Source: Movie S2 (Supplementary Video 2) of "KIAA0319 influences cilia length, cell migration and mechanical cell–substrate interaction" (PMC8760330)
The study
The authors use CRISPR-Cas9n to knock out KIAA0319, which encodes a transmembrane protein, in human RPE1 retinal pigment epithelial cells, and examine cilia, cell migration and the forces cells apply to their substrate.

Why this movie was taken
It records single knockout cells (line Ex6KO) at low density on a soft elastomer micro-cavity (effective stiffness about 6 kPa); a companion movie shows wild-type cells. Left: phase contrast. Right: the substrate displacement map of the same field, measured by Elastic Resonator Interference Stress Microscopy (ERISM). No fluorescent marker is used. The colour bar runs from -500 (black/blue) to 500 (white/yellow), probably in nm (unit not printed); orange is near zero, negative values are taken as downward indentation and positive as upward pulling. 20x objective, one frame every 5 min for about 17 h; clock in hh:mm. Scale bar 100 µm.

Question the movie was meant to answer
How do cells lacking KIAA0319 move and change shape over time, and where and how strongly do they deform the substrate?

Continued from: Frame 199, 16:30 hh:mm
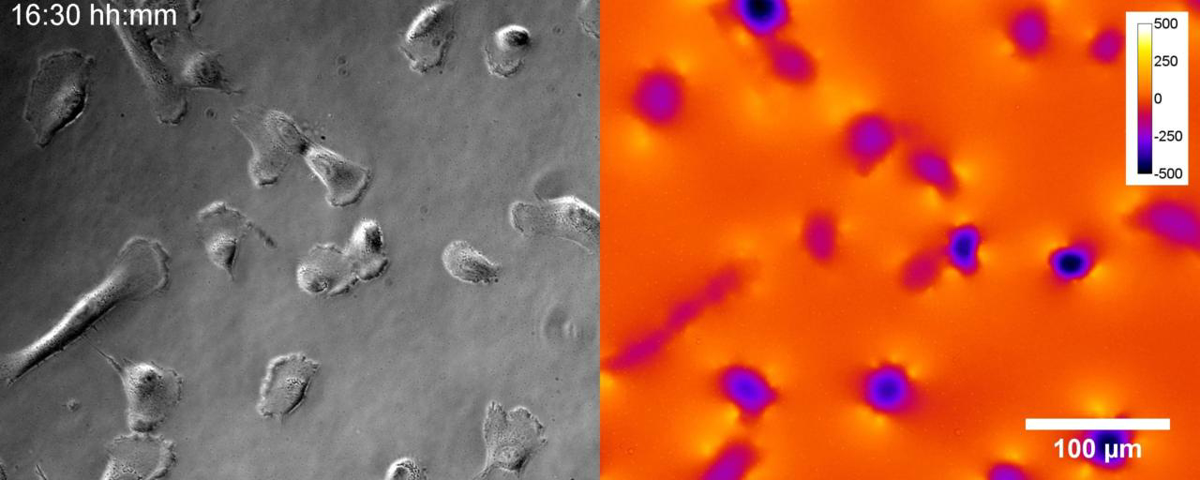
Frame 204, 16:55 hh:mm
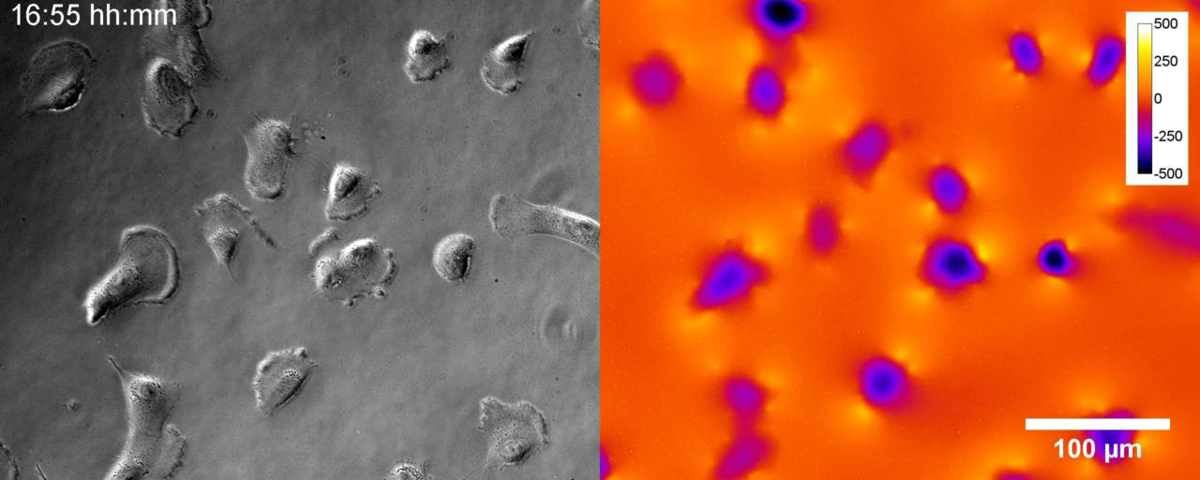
Rear release now tests the load-spreading idea directly. The long spindle cell stays stretched until 16:40, loses its rear attachment by 16:45 and recoils toward its lamella. Its dent shortens and deepens from about -120 to -200 within five minutes and -300 by 16:50, with flank lifts appearing. So rapid a gain favours existing tension being concentrated under a shorter body over the earlier alternative of weak contractility, although added myosin activation remains possible. Conversely, the lower-left cell, the one that repeatedly fell silent in contact, elongates against a new neighbour and eases from about -320 to -200.

Two more cells deepen to about -300 as they shorten: the upper-left one draws in its elongated body, and one of the central upper pair draws in its rear and parts from its partner by 16:55. The left sister and the cell it met press together, merging their dents near -430.

The right sister rounds by 16:50, yet its shrinking dent stays near -470. Unlike the mitotic balls, it keeps a loaded, adherent footprint, so contractile compaction is likelier than division at this point.

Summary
These knockout cells crawl by coupling a thin leading lamella to a contractile body. Actin assembly, integrin adhesion and myosin II probably drive this, but none is labelled. Each interphase cell usually dents the gel beneath itself and lifts it at its flanks or ends (00:00), and the pattern turns with the cell (by 01:10). Cells meet, join by necks and part with lamellae facing away (02:30-03:30, 07:35-08:40), fitting contact inhibition of locomotion. Division interrupts traction: rounding nearly abolishes the dent, and it returns as daughters respread (01:25-02:30, 04:20-06:15, 10:00-12:10). One right-hand cell cleaved by 11:40, its daughters reached about -440 by 12:10, and their bridge gave way by 14:35. Cells that release a tail or neck often recoil into a shorter body with a deeper dent (01:15-01:35, 03:10-03:30, 04:50, 07:55, 10:15-10:40, 16:45-16:50), while stretching cells usually ease. Dent depth therefore reflects adhesion, load geometry and contractility together. Most cells remained motile and contractile to 16:55.

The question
The movie answers partly. It shows clearly that cells lacking KIAA0319 can polarise, migrate, reverse after contact, divide and deform the gel. They alternate between broad-lamella, crescent, elongated and compact shapes, denting the gel under the body and lifting it at peripheral sites (00:00, 02:30, 08:40). Dents range mostly from about -120 to -490 (probably nm; median near -270), sometimes passing the scale limit, and fall near zero during mitotic rounding (10:30). The companion wild-type movie, on the same scale, shows clearly shallower dents: median near -160 and none beyond -300 in the frames sampled, against about two in five here. That suggests the knockout cells deform the gel more, but it compares one field of each, and clone, cavity or density differences could contribute. Strength is only semi-quantitative, because displacement is not force, the scale saturates and neighbouring dents overlap. Tracking individual cells would be needed for speed and persistence, and rescue lines to tie any difference to KIAA0319.

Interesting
First, dents deepen within minutes of rear release (01:15, 04:50, 07:55, 16:45-16:50). Existing tension may concentrate under a shorter body, or myosin may be activated. The association is fairly secure, although one release near 14:00 only doubled a shallow dent; the cause is not. Cut tails with a laser while calculating total force and imaging a myosin or RhoA reporter.

Second, one spread cell repeatedly stops indenting without rounding while joined to neighbours (07:35, 11:50-12:10, 14:50), and recovers each time as it pulls away (07:55, 12:55-14:10, 15:45-16:10). Neighbours may balance its contraction or offset its dent, or contact may weaken its adhesions. I am confident of the repeated loss, unsure of the reason. Ablate the contact while imaging paxillin and cadherin.

Third, daughters regain traction at different rates: one pair reached about -470 by 11:40, its neighbour only about -200. Inherited adhesion or actomyosin state could contribute, but the right-hand pair exceeded its parent's latest pull, and overlapping displacements and few divisions make this tentative. Follow many pairs, with wild-type and rescue lines, using paxillin and myosin markers through mitosis.

